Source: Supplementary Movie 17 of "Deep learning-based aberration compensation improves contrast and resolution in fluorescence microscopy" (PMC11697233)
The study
The authors train neural networks ("DeAbe") on images from the shallow side of fluorescence stacks to which synthetic optical aberrations have been added. They then apply the networks to stacks from several microscopes and samples, and compare the output with the raw data.

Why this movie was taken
It is one of the live calcium recordings. A day-1 adult C. elegans (strain ABA0001, lite-1 mutant background) expresses the calcium indicator GCaMP6s, fused to mKate2, from the ceh-24 promoter in neurons; GCaMP6s brightens when calcium rises. The worm is partially immobilised in cured polymer between coverslips and its head region is imaged by instant SIM at about 1.5 volumes per second. Top: raw; bottom: the same data after DeAbe. Right: enlargements of the red boxes. View is XY; whether it is a projection or a single plane is not stated. Colour appears to code intensity (blue low, yellow-white high). What the purple arrows mark is not stated. The clock runs from 423.5 to 493.6 s. Scale bars 10 µm.

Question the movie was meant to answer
How do the structures and the calcium-reporter intensity in the worm head look over time in the raw and the processed recordings?

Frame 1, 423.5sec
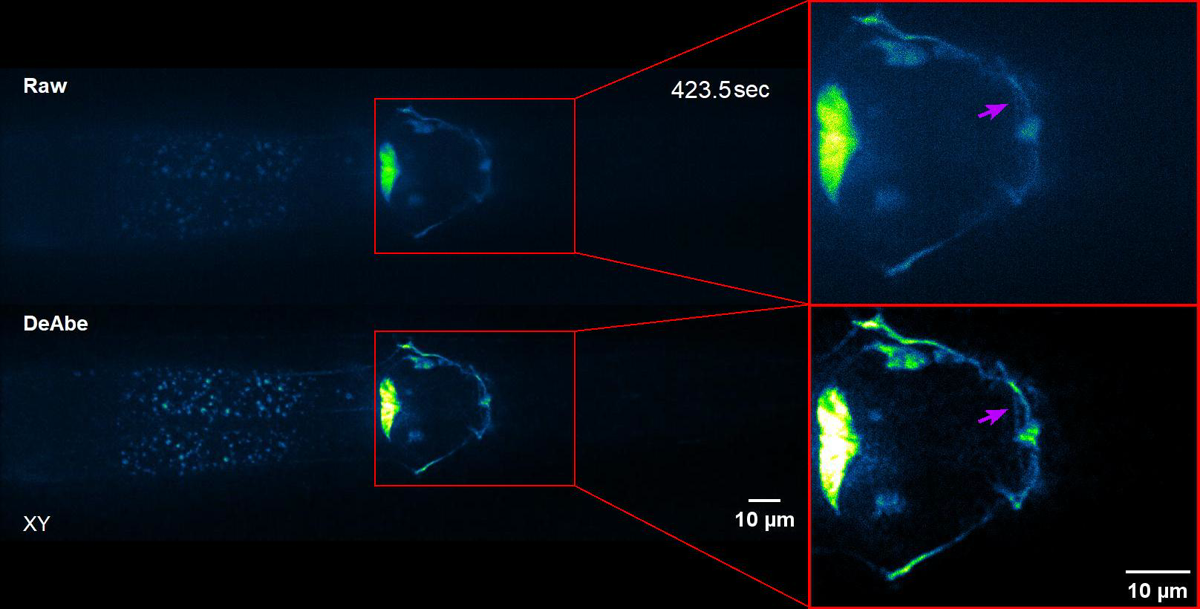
The ceh-24 promoter is known from other work to be active in the cholinergic SMD, SIA and SIB neurons, whose axons loop through the nerve ring and then run back along the body in sublateral cords. SMDs help drive head bending: they synapse onto head muscle, and their voltage-gated calcium entry during depolarisation would brighten GCaMP6s. The lite-1 mutation blunts the worm's own response to blue excitation light, so activity should be less driven by the imaging itself. The recording asks whether calcium changes in these thin neurites can be followed, raw and after DeAbe.

The granular field is probably autofluorescent gut granules in the anterior intestine, which would place the nose at the opposite end. The neurites arch around a dark space about 30 µm long, probably the pharyngeal terminal bulb, with the nerve ring at its front. Small swellings beside the arch look like cell bodies. The brightest body, at the rear of the bulb, is probably m8, a pharyngeal muscle cell known to express ceh-24, rather than a neuron.

At present the neurites and somata are dim in raw data. DeAbe separates parallel strands near the arrow and reveals a faint process running back alongside the intestine. One frame cannot distinguish resting calcium from expression level.

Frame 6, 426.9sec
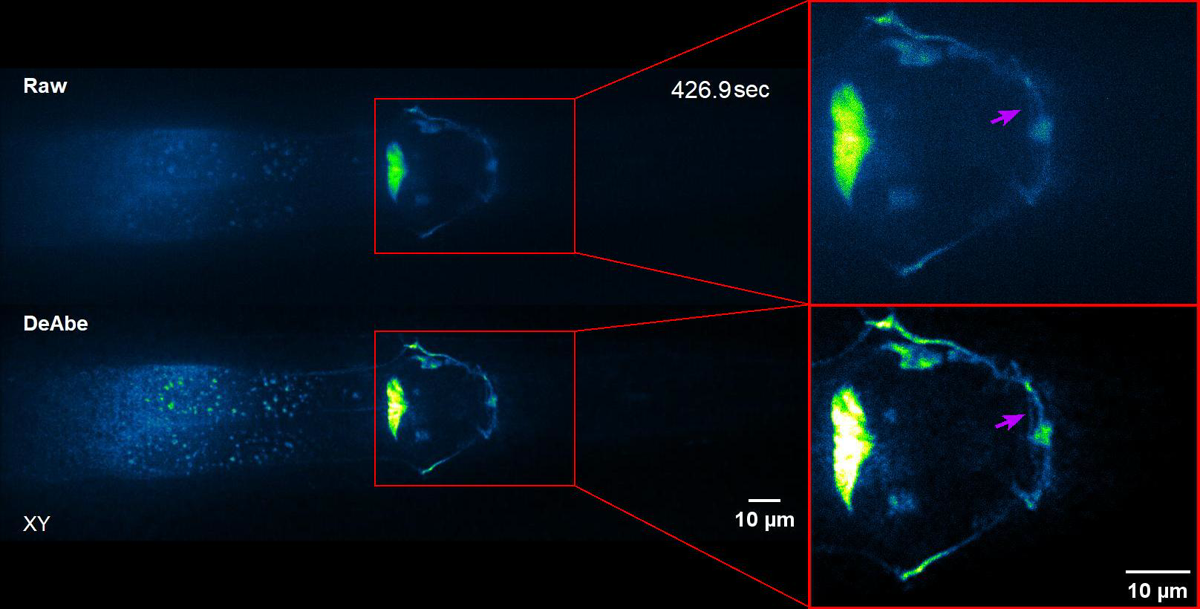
A calcium wave is probably sweeping forward through the intestine. A diffuse glow enters from the posterior by about 424.2–424.9 s, then its front advances tens of µm over the next two seconds. It brightens as it reaches the granular anterior gut, while the rearmost visible gut dims. The granules ahead of the front stay sharp and little changed, which argues against a focus shift.

In other work, intestinal calcium waves start in the most posterior cells and spread forward through IP3-receptor calcium release and gap junctions, pacing the defecation motor program about every 45–50 s. The gut is not a recognised ceh-24 site, so GCaMP6s may be leakily expressed there. The direction supports the proposed nose position.

The gut granules, neurites, somata and putative m8 slide together about 2 µm toward the nose. The slide is even, about 0.4 µm per volume, with no step as the wave passes, so it gives no sign of a muscle contraction triggered by the wave. The neurites and somata show no clear intensity change, so no neuronal response is evident yet.

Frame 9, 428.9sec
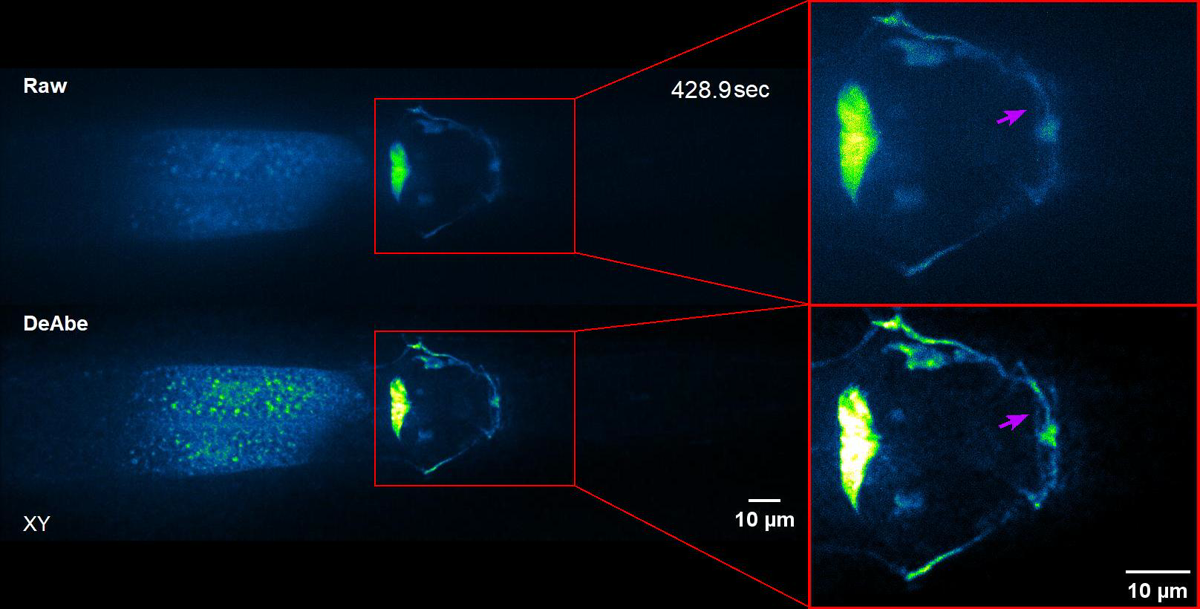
The intestinal calcium wave reaches the anterior gut, travelling fast and without a pause. Its front gains roughly 10 µm in each volume to 428.2 s and nearly 20 µm in the next, so it runs at about 15 µm per second or more. The two sides of the gut are out of step: one leads by about 10–15 µm, so the front slants, and by 428.9 s its leading side lies within about 10 µm of the putative m8 while the other is still well behind. Neighbouring cells on opposite sides of a ring are therefore probably recruited separately, each by signal crossing gap junctions and triggering IP3-driven release, though the volume rate is too coarse to prove it.

The rearmost visible gut dims further, so calcium travels as a band, with pumps probably clearing it behind the front. The granules appear brighter after DeAbe probably because they sit on raised cytosolic GCaMP6s signal, since autofluorescence should not respond to calcium.

The neurites, somata and putative m8 shift about 1 µm further toward the nose, without a clear intensity change. An anterior body contraction often follows wave arrival in other work, but none is visible yet.

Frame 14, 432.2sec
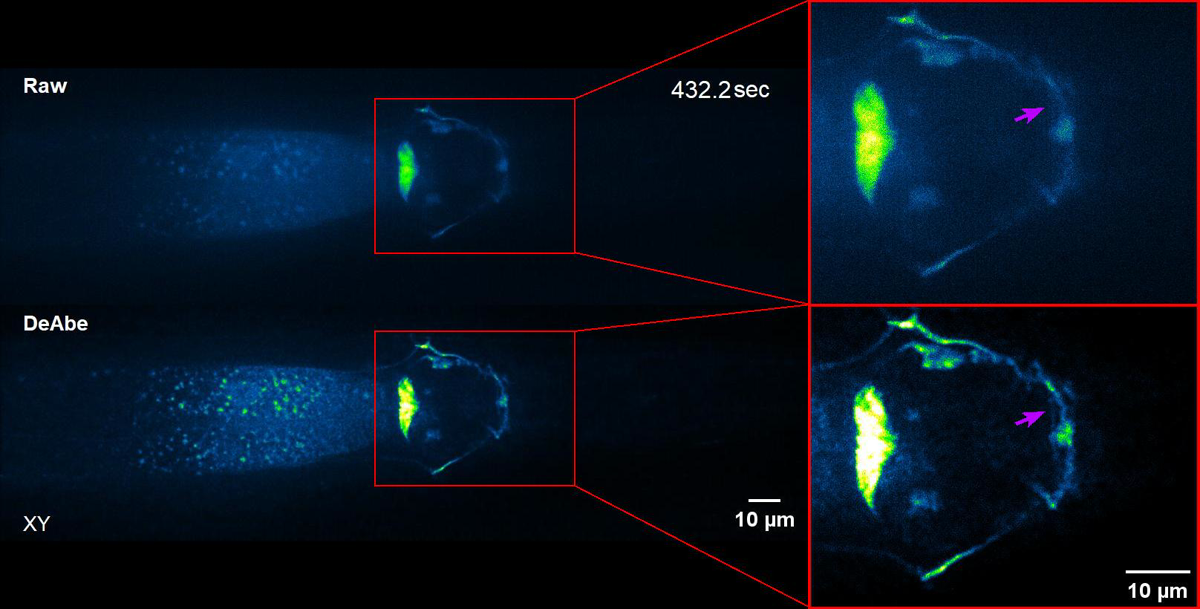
The intestinal calcium wave completes its run and starts to decay. By 429.5 s the lagging side has caught up and the foremost gut is lit, so the glow now tapers forward to the putative m8. The late region probably belongs to int1, the first ring of four cells, which a forward wave should reach last.

From about 430 s the diffuse glow fades in the rear of the visible gut while the anterior taper stays lit. The granules now stand out more sharply in raw data, which fits cytosolic GCaMP6s dimming over steady autofluorescence as pumps clear calcium.

Mostly after 430.2 s, granules, putative m8 and nerve ring shift nearly rigidly about 2–3 µm toward the nose. This suggests passive pushing or sliding, without obvious local shortening. The neurites and somata show no clear calcium change, and the faint haze around m8 is probably gut light from out of focus.

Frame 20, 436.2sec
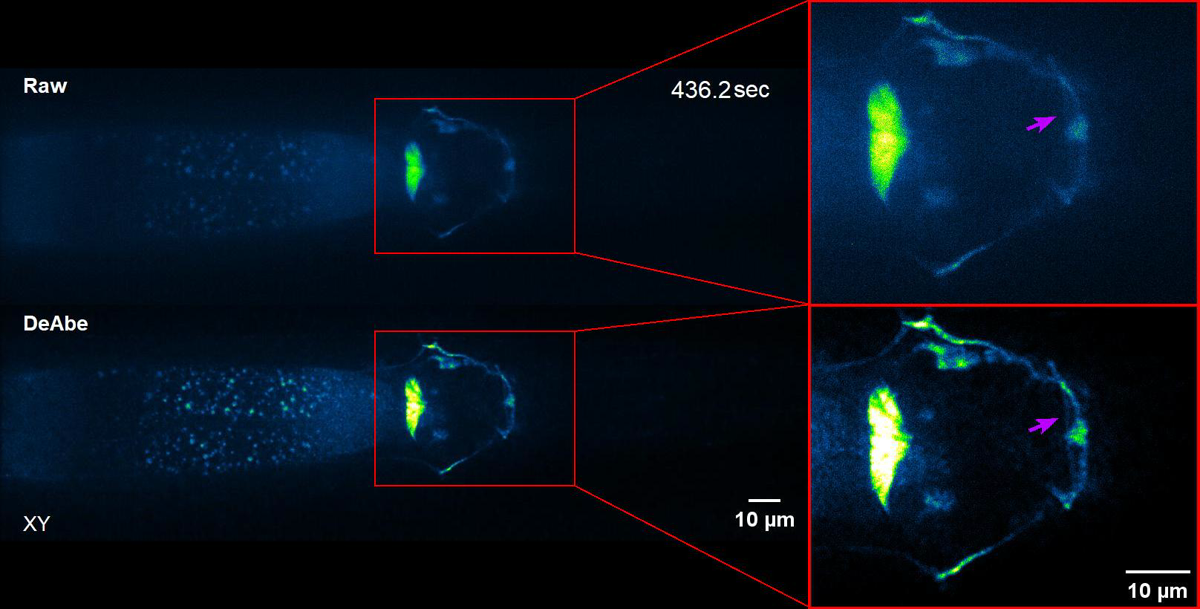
The foremost intestinal cells are the last to recover from the first calcium wave while a second calcium rise probably begins behind them. The diffuse glow drains from the rear of the granular gut forward, leaving mainly a dim anterior taper next to the putative m8. Recovery thus follows the order in which the wave arrived, as expected if pumps in each cell ring return calcium to the ER or export it. The granules persist as the glow around them fades, which supports their being autofluorescent.

A new diffuse band appears at the rearmost edge by 435.6 s and, with a fairly straight front, fills about 25 µm of visible gut by 436.2 s. The tissue slides only about 2 µm noseward over the interval, too little to carry this band into view. It follows the first wave's entry by about 11 s, much sooner than the usual 45–50 s defecation rhythm, so it may be a partial or irregular wave; whether it will propagate is unknown.

The neurites and somata show no clear calcium response.

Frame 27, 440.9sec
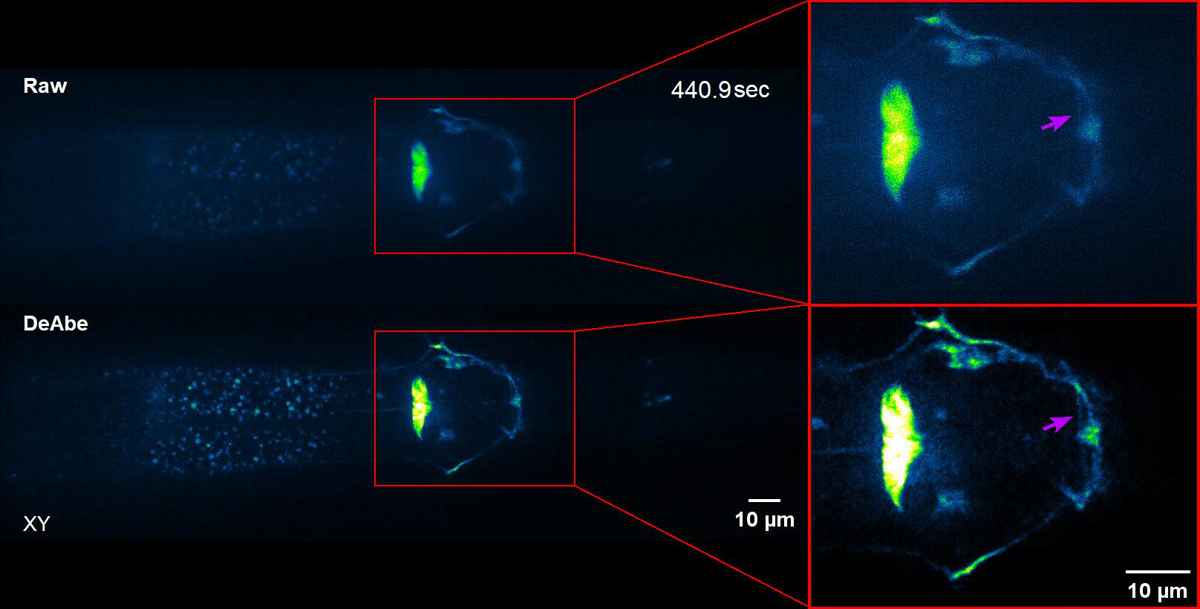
The second intestinal calcium rise probably propagates only partway and dies out. Its front creeps forward roughly 25–30 µm between 436.2 and 439.6 s, dimming as the rear empties behind it, and leaves only a faint trace near the rear of the granular zone at 440.9 s. The cells ahead had just finished the first wave, so partly depleted ER stores or IP3 receptors still recovering from calcium-dependent inhibition may have stopped regeneration there. Meanwhile the foremost gut cells lose their remaining glow by about 439.6 s, making the neurite running back beside them easier to see after DeAbe.

At 440.9 s a small paired signal appears near the midline, about 40–45 µm in front of the nerve ring. It could be a brief calcium rise in pharyngeal muscle, perhaps in the metacorpus, or pharyngeal movement exposing fluorescent material; raw data show it too, so DeAbe did not create it.

The neurons and putative m8 slide about 2 µm noseward without a clear calcium change.

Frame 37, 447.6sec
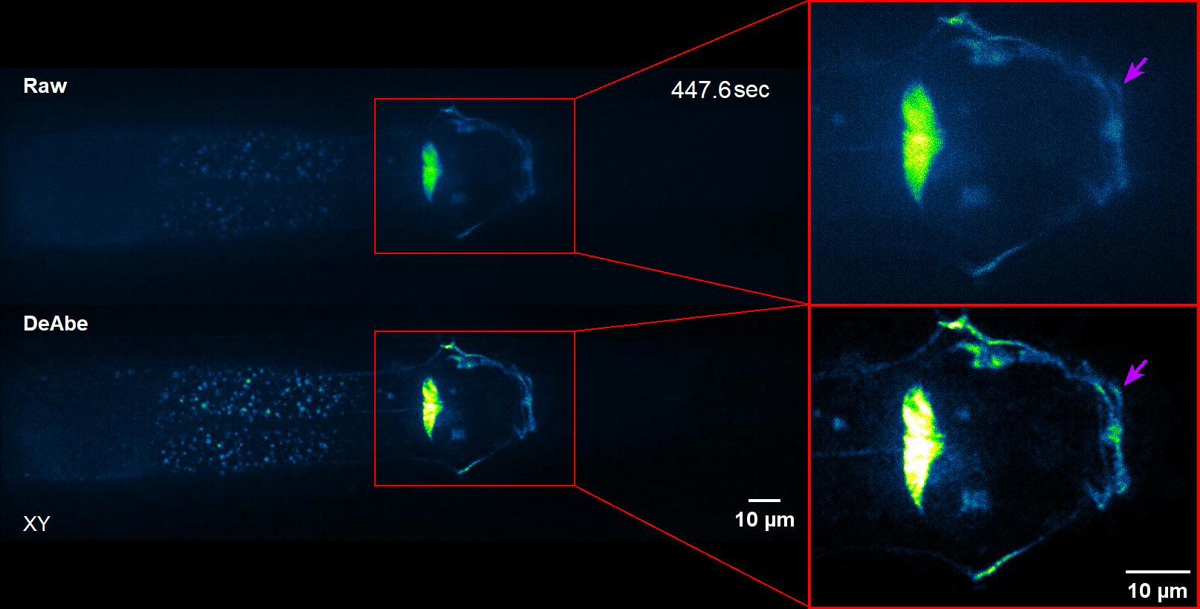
A third calcium rise probably starts in the intestine, and it starts in two steps. The gut is quiet through about 443.6 s. A weak glow then enters the rearmost gut from about 444.9 s, creeps to roughly 25 µm by 446.2 s and stays at that low level. By 447.6 s it strengthens, first along one side, and fills roughly the rearmost 45 µm of visible gut. The tissue slides only about 3–4 µm noseward meanwhile, too little to carry the glow in. A small release that lingers before a stronger one would fit posterior cells near threshold for IP3-receptor release.

The three rises begin near 424, 435.6 and 445–447.6 s, about 10–12 s apart. That weakens my idea of a single irregular partial wave and suggests a faster repeating oscillation, perhaps altered by confinement or illumination. Whether this one regenerates in the anterior cells, which have had longer to refill their stores, is not yet visible.

The paired signal in front of the nerve ring is nearly gone by 442.2 s, fitting a brief pharyngeal calcium rise or movement through focus.

DeAbe resolves two strands at the ring's bend from 442.2 s, probably through a slight change in tissue position, because neurites, somata and putative m8 show no sustained calcium change.

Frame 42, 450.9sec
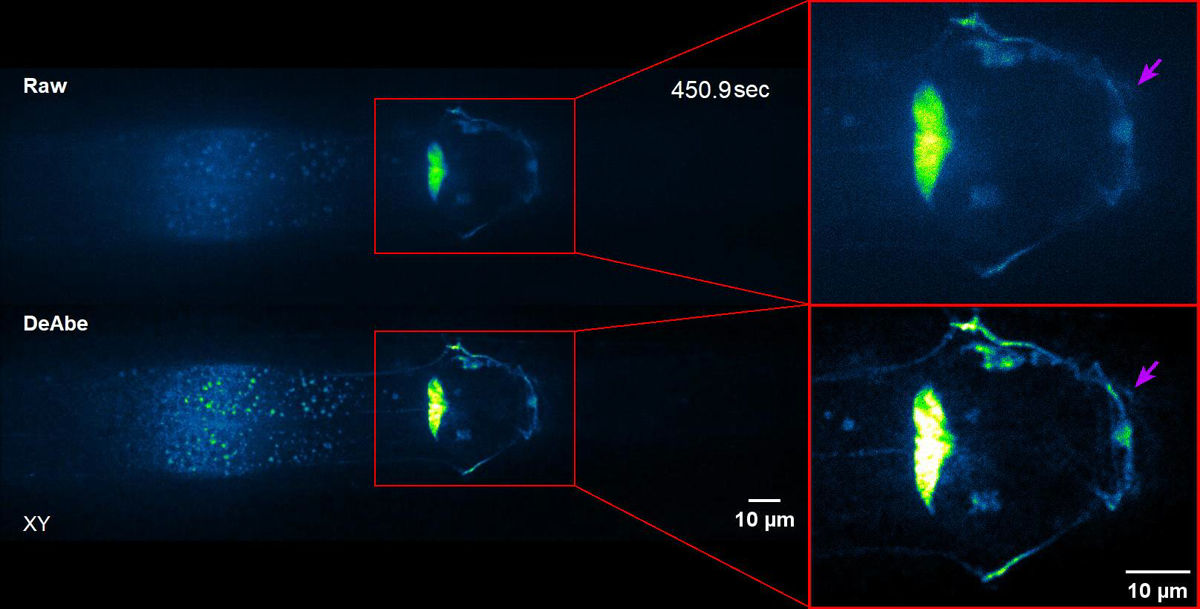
The third intestinal calcium rise now propagates as a regenerating wave and recruits gut cells that the second barely reached. Its front advances without stopping: about 10–13 µm per volume to 448.9 s, then only about 6 µm per volume, ending roughly 30 µm inside the granular zone. It brightens as it goes, while the rearmost gut dims from 449.6 s, leaving a moving band. This fits the idea that the second rise met cells still recovering: a longer rest would let IP3 receptors recover and ER stores refill.

The slowing begins just where the second rise died. Cells there may still be partly inhibited, or calcium and IP3 may cross gap junctions into the next cell ring less easily. The band keeps brightening to 450.9 s and the granules ahead stay unchanged, so it is slow here but not yet failing.

The neurites, somata and putative m8 slide only 1–2 µm noseward without a clear calcium change. DeAbe shows the processes running back beside the gut a little better, more likely through position than activity.

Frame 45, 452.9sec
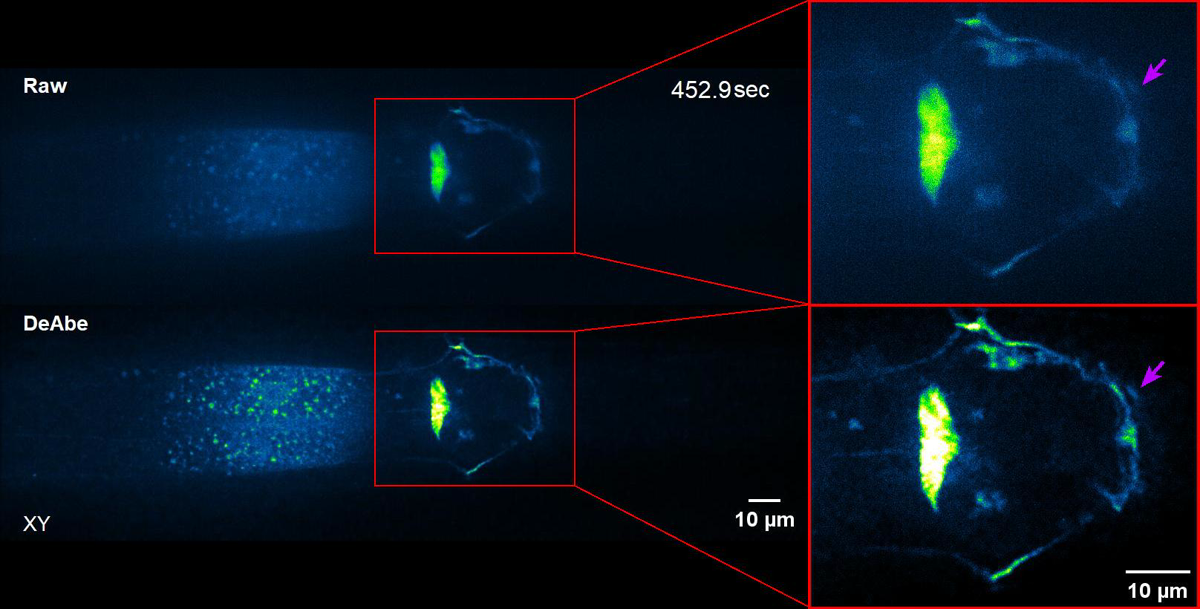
The third intestinal calcium wave gets through the slow stretch, enters the next gut cells and runs almost to the front of the intestine. The front speeds up again, gaining about 10 µm in each volume from 450.9 to 452.9 s. While it does so the band first becomes broader and fainter, with a weak glow among the anterior granules at 451.6 s, and then brightens by 452.9 s as the rear of the granular gut fades.

This faint spread followed by a strong rise suggests that a little calcium or IP3 crosses gap junctions first, then triggers IP3-receptor release in the recruited cells. By 452.9 s the front is about 20 µm behind the putative m8, leaving only the foremost cells, probably int1, unlit. Here the two sides of the gut light together behind a nearly straight front, unlike the slanted front of the first wave. The wave takes about 5 s to get here from its strengthening at 447.6 s, much as the first took from its entry.

The neurons and putative m8 slide about 1 µm noseward without a clear calcium change, so this large intestinal signal has no visible neuronal counterpart.

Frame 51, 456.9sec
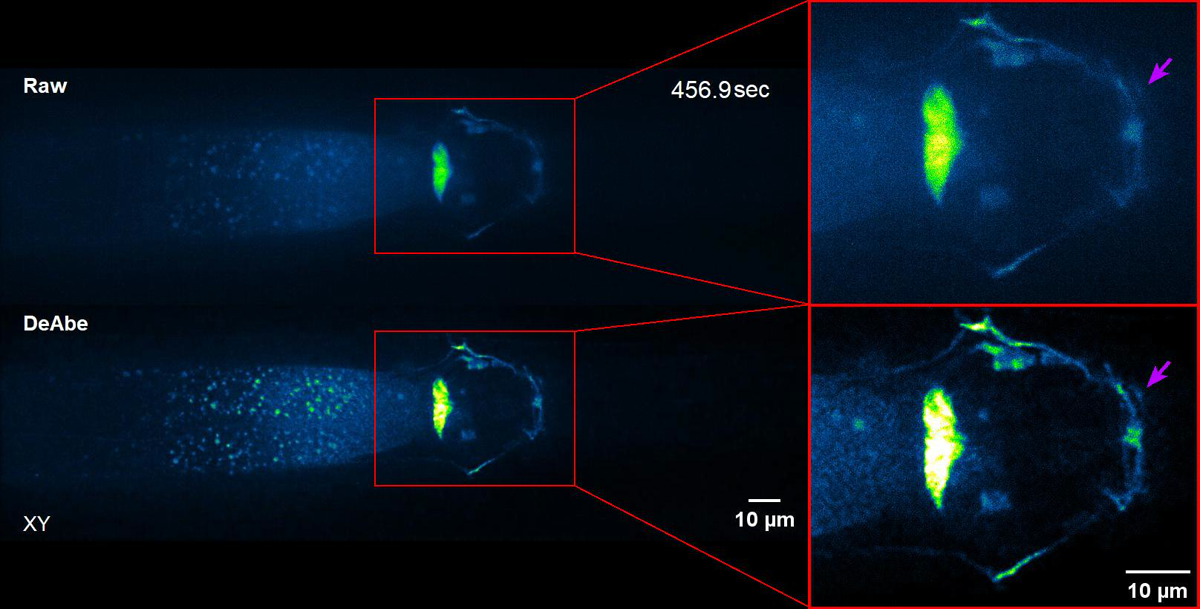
The third intestinal calcium wave completes its run, and the foremost cells, probably int1, are again the last recruited. By 453.6 s the front is about 15 µm behind the putative m8 with a faint glow ahead of it, and by 454.2 s calcium fills the tapering front of the gut to just behind m8. Crossing this last stretch takes about 1.3 s, against roughly 0.7 s in the first wave, so transfer into int1 may be slower here, although the first wave arrived with one side already ahead.

A patch on one side of the granular gut peaks around 453.6–454.2 s, then fades, so neighbouring cells may not release in unison; a calcium-filled nucleus is another possibility. From about 454.9 s the glow drains from the rear forward, leaving the anterior taper lit and the granules distinct, repeating the first recovery. No clear fourth rise has entered yet.

The neurites, somata and putative m8 move only about 1 µm noseward, without a clear calcium change even as the adjacent gut lights up.

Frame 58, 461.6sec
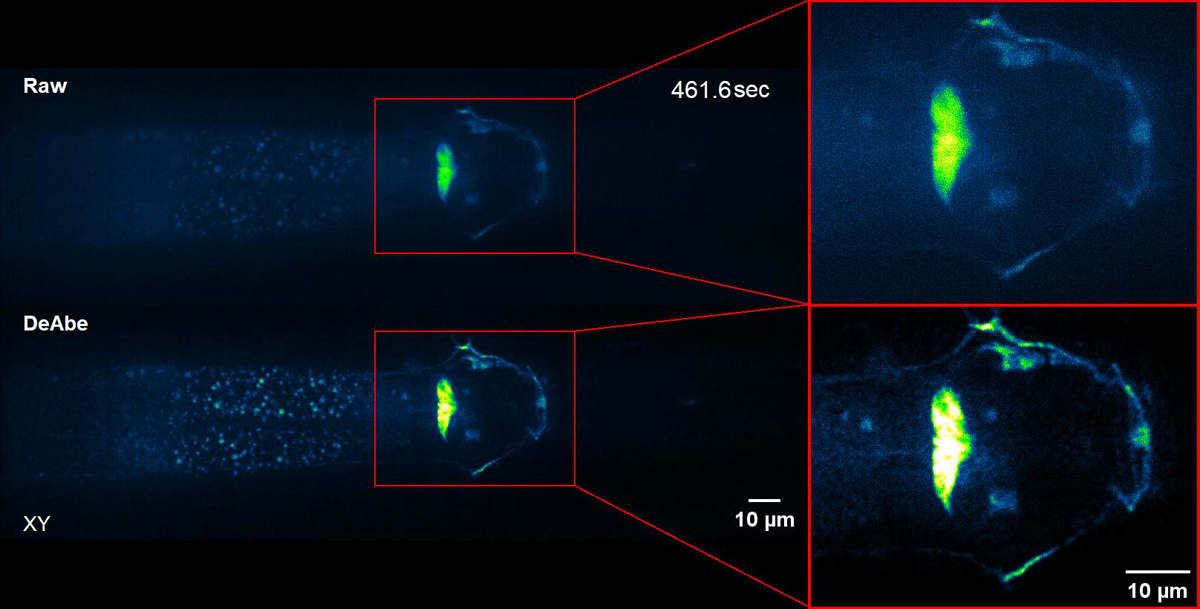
The intestine alternates between waves that run to the front and rises that stall. A fourth calcium rise enters by 458.2 s, filling the rearmost ~20 µm of visible gut behind a straight front. That front reaches ~40 µm by 459.6 s and ~50–55 µm by 460.2 s, then barely advances at the edge of the granular zone while the rear empties behind it. By 461.6 s only a faint patch remains, so it is probably failing like the second. Entries remain ~11 s apart, so every other one may find the anterior cells still refractory, with inhibited IP3 receptors or underfilled stores. This probably reflects 2:1 conduction.

The foremost cells finish recovering from the third wave, and as their glow clears, DeAbe again shows the neurites beside them.

The paired signal in front of the nerve ring recurs at 460.9 s and fades by 461.6 s. Both appearances accompany a stalling rise, but two are too few to establish a link; pharyngeal activity or movement remains possible. Neurites, somata and putative m8 slide 1–2 µm noseward without clear calcium change.

